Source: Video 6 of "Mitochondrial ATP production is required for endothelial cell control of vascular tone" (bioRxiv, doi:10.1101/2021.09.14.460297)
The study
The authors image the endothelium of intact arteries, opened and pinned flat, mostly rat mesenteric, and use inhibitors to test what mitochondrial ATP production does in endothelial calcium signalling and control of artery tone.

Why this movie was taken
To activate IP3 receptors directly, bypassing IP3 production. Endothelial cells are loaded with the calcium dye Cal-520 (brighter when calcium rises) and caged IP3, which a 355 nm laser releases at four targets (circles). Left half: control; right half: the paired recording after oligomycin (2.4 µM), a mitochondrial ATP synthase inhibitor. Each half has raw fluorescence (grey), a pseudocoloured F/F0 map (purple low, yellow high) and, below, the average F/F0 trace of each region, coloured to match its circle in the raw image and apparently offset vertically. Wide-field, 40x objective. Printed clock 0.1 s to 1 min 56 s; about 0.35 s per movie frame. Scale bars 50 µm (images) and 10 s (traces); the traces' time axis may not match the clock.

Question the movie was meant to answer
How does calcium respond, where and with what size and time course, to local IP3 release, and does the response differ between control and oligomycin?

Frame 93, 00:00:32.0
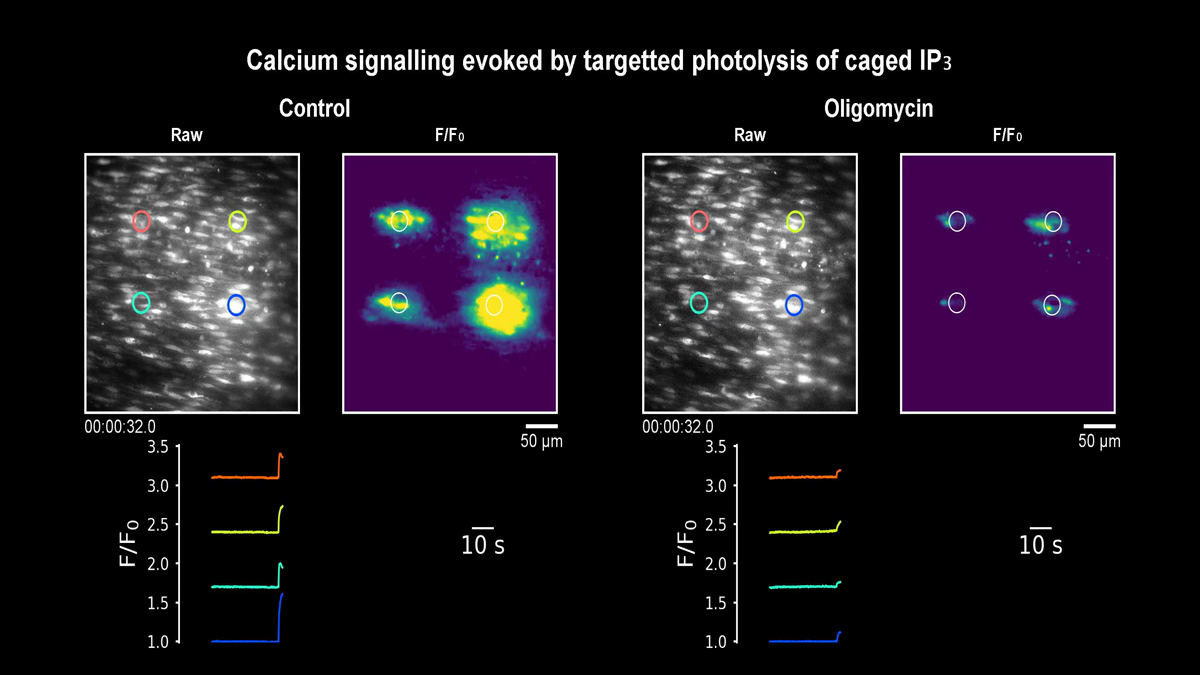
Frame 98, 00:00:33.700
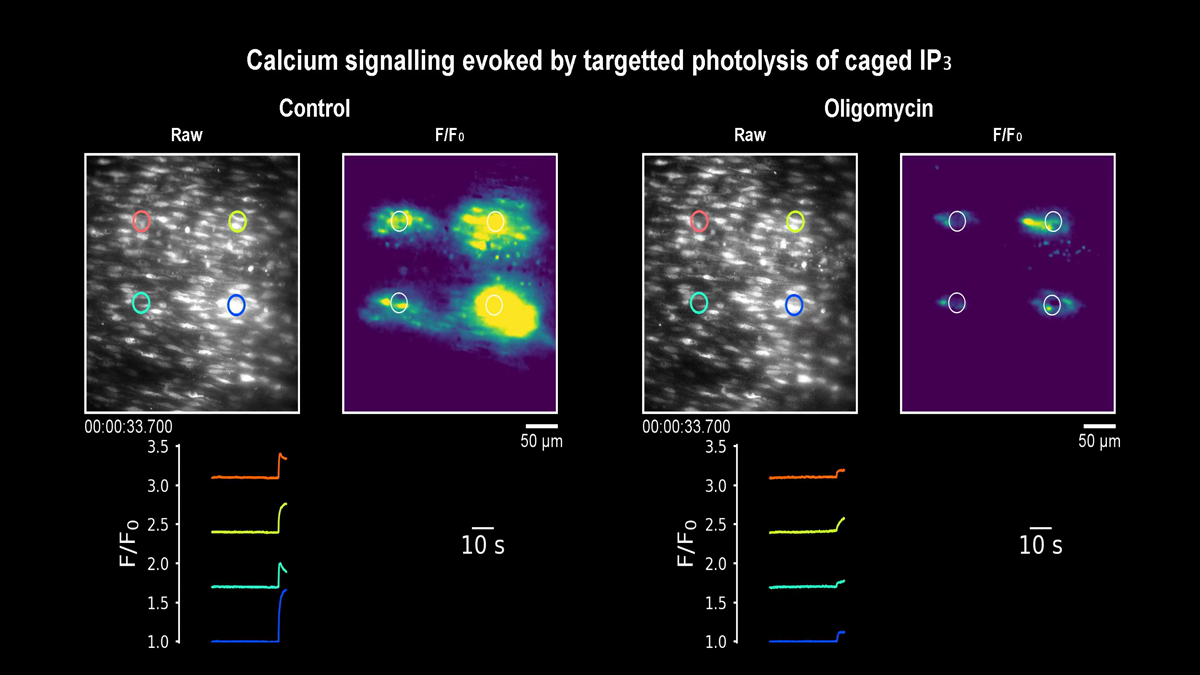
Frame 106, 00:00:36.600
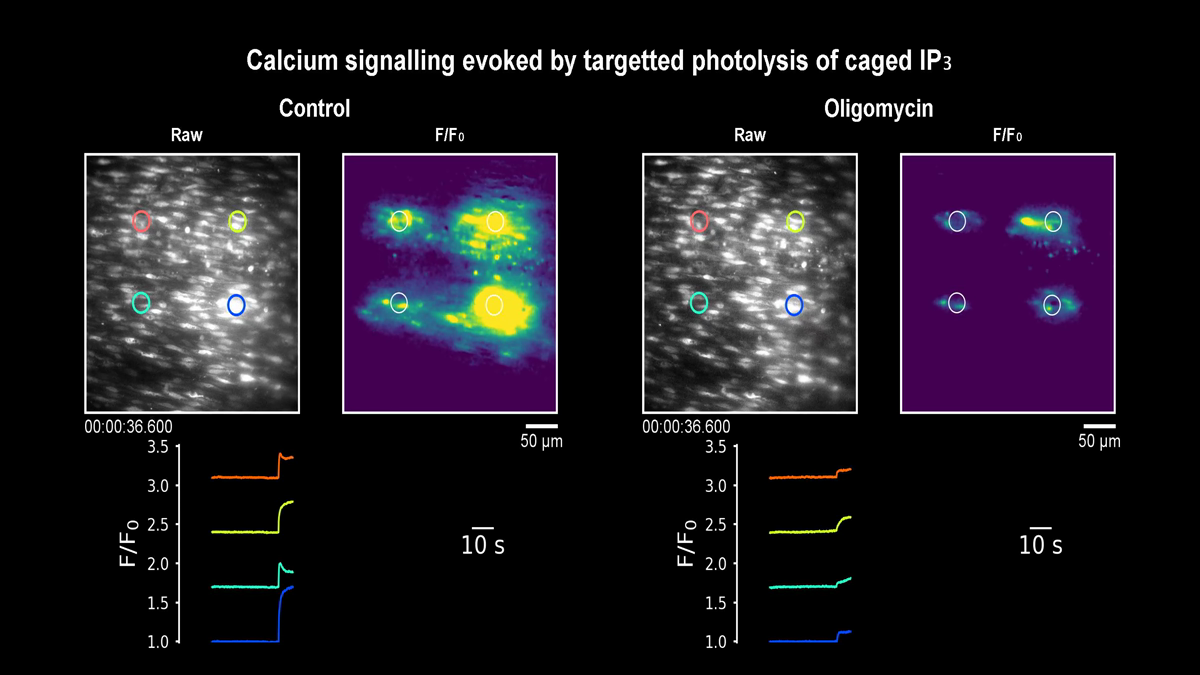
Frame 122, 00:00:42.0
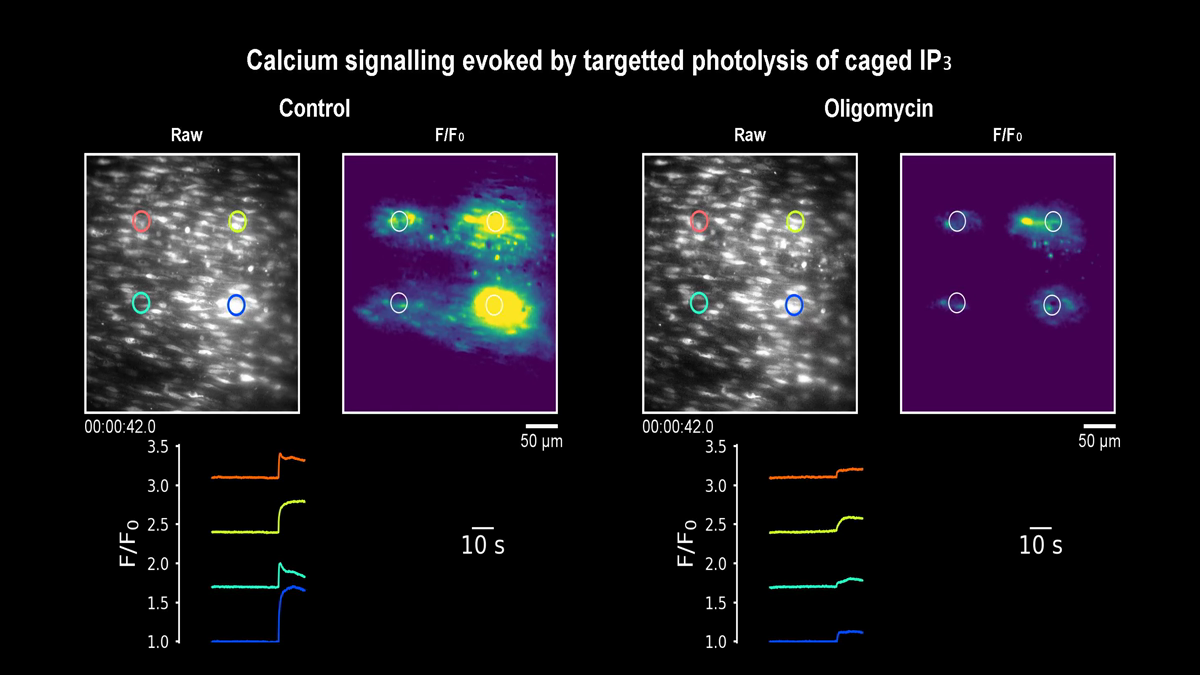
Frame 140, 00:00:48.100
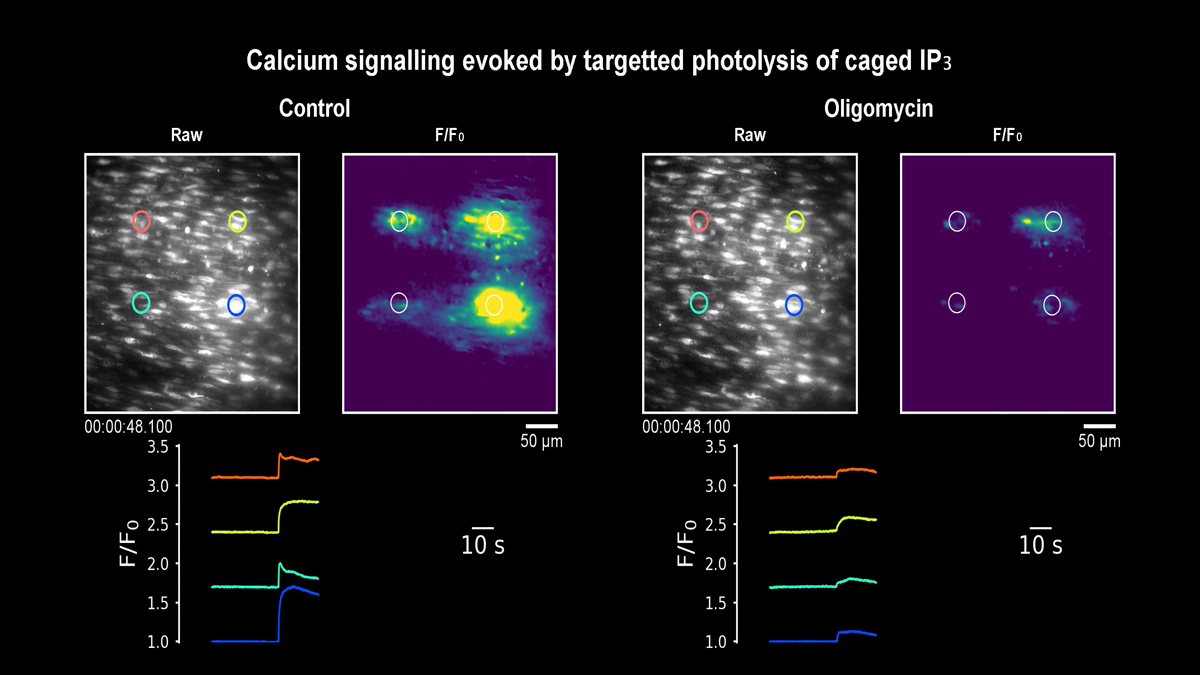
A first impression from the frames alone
The strongest oligomycin response lies beside the upper-right target, recurs in the same place and is largest more than a minute after uncaging. Seen: with oligomycin a streak just outside the circle lights first, dims and re-brightens with each cycle, then grows into a saturated streak about 60 µm long by about 1 min 39 s, exceeding its first response. In control the brightest lasting core is inside the circle, yet a small hot spot persists on the same flank (for example at 1 min 3 s and later). Inference: one or a few cells there may be intrinsically sensitive to IP3 or less dependent on mitochondrial ATP, while the targeted cells are suppressed. Growth over successive events is not what simple run-down of uncaged IP3 predicts. A shift of the laser spot relative to the drawn circle is a competing reading.

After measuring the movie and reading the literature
One strip of cells escapes mitochondrial inhibition
When a drug blocked mitochondrial energy production, most artery-lining cells answered a flash of the messenger IP3 weakly, but at one of four flash sites a strip about one or two cells long came close to its normal calcium level and then lit up again, more broadly, about a minute later.

The deciding test is missing: uncaging was not shown twice without drug in this field. What follows concerns one strip at one of four targets.

With mitochondrial ATP synthase blocked, calcium responses to uncaged IP3 fell to about a third to a half of control. One strip did not follow. It lies about 15-50 um left of the upper-right target, parallel to the cells, and is roughly one or two cells long.

The first reader's observation holds. The strip brightened after the flash, dimmed, and brightened again near 69-73 s and 98-102 s. Saturated area was 115 um2 early and 405 um2 at frame 288. Growth is marked near the target; the far end only slightly exceeds its first peak. All three events travel outward. The streak does not clearly light before the circle.

In the strip, 141 of 161 pixels reach control F/F0; elsewhere this is 0 pixels at two targets and 11 of 5275 at the third. But most of this comes from the late events: at first the strip was about equal to control (1.96 against 2.04), and few pixels exceeded it. Part of the colour map is saturated. A later peak larger than the first occurs in 20 of 170 oligomycin tiles, at both right-hand targets, and in 0 of 369 control tiles. Smaller ripples also occur in control at the upper-left target, so recurrence alone is not a drug effect.

Movement, focus, illumination and repeated frames do not explain it. A common laser shift is unlikely. Carry-over from the first flash raised baseline fluorescence at the right-hand targets and exaggerates the dark circle, but raw counts still rise in the strip.

The best reading is ordinary variation between cells in sensitivity to the block. Higher IP3 sensitivity, lower dependence on mitochondrial ATP, and a lower IP3 dose in the second run cannot be told apart; the strip was already a high responder in control. ACh movies under oligomycin show small residual responses and almost no late regrowth.

The paper does not mention the strip or plot this oligomycin recording. Its Figure 7C shows a hot cell just off the target and late isolated transients under oligomycin, and Figure 7D counts residual responders. The group has also written that some cells are less affected when H2O2 suppresses uncaging responses (PMC6891240). Only the late, larger, outward-travelling events in one strip are left as new.

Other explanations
1. Lower effective IP3 in the second run (used-up cage or lower sensitivity), turning a plateau into separate waves in the best responders. For: control decays smoothly from a plateau at UR and oligomycin gives events; the strip ranked high in control; the weaker control UL target also ripples (17/69 tiles). Against: sister papers report reproducible repeat uncaging; late events exceed control in the strip. About 25%; it can coexist with the main reading.
2. Carry-over from the first flash: F0 raised 1.25x in the UR circle and 1.42x in the LR circle against 1.13x far away, at the places still bright at the end of control (1.30, 1.51). This darkens the circle interior. Against it as a full account: UR flank F0 is raised nearly as much (1.21x), and raw counts still fall in the circle (99 to 65) and rise at the far spot (84 to 129). About 12%.
3. Laser spot shifted left. For: first-frame centroid UR -12, LR -16 um. Against: UL +11, LL -2; control footprints lie within about 4 um of all four circles; the UR circle lights at once; a fixed shift cannot give regrowth 40-70 s later. About 5%; per-target mis-aim is not excluded.
4. Spontaneous activity. For: UR baseline was rising before the flash. Against: spontaneous events are nearly abolished by oligomycin in Video 2 and Fig 5. About 2%.
5. Movement, focus, illumination, splicing: rejected. About 1%.

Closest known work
Nearest, opened (passages): PMC6891240. Caged IP3 in rat mesenteric endothelium with H2O2, which depolarises mitochondria; it states that sensitivity was heterogeneous and some cells were less affected. Same: spared cells under a mitochondria-linked block of uncaging responses. Differs: agent; no late regrowth in the passages read. Left as new: only the late, larger, outward-travelling events in one strip under oligomycin.
PMC4836367 (opened, passages): fixed, clustered differences in ACh sensitivity; no oligomycin.
PMC9328419 (opened, passages): repeat uncaging is reproducible and waves pass between cells; gap-junction drugs.
PMC7042112 (opened, passages): reproducible uncaging 15 min apart, oscillations counted per cell; FK506.
PMC6341391 (opened, passages): mitochondrial ATP supports IP3 signals; oligomycin leaves store content unchanged.
PMC9909368 (opened, passages): published source paper.

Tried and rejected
Common laser shift; drift, focus, repeated frames; far-field brightness and registration error. F/F0 carry-over found partial. Saturation test: sparing survives in unsaturated pixels (164 map pixels; 346 raw) but is mostly late. The claim that recurrence is confined to oligomycin was dropped, because control UL ripples (17/69 tiles); only late peaks exceeding the first are confined to oligomycin (20/170 v 0/369). NMF gave no clear cell count (residual 22, 11, 8% for 1-3 components). Control-versus-oligomycin peak correlations (0.66-0.91) are not used, because dye loading can produce them. The decoding of other movies in a check was wrong (bad crop, merged dots) and is replaced by a check. There, oligomycin ACh hot spots lie on high control sites (250 v 221 random) but hardly above ordinary control maxima (246), so they do not show that the same cells are specially sensitive.

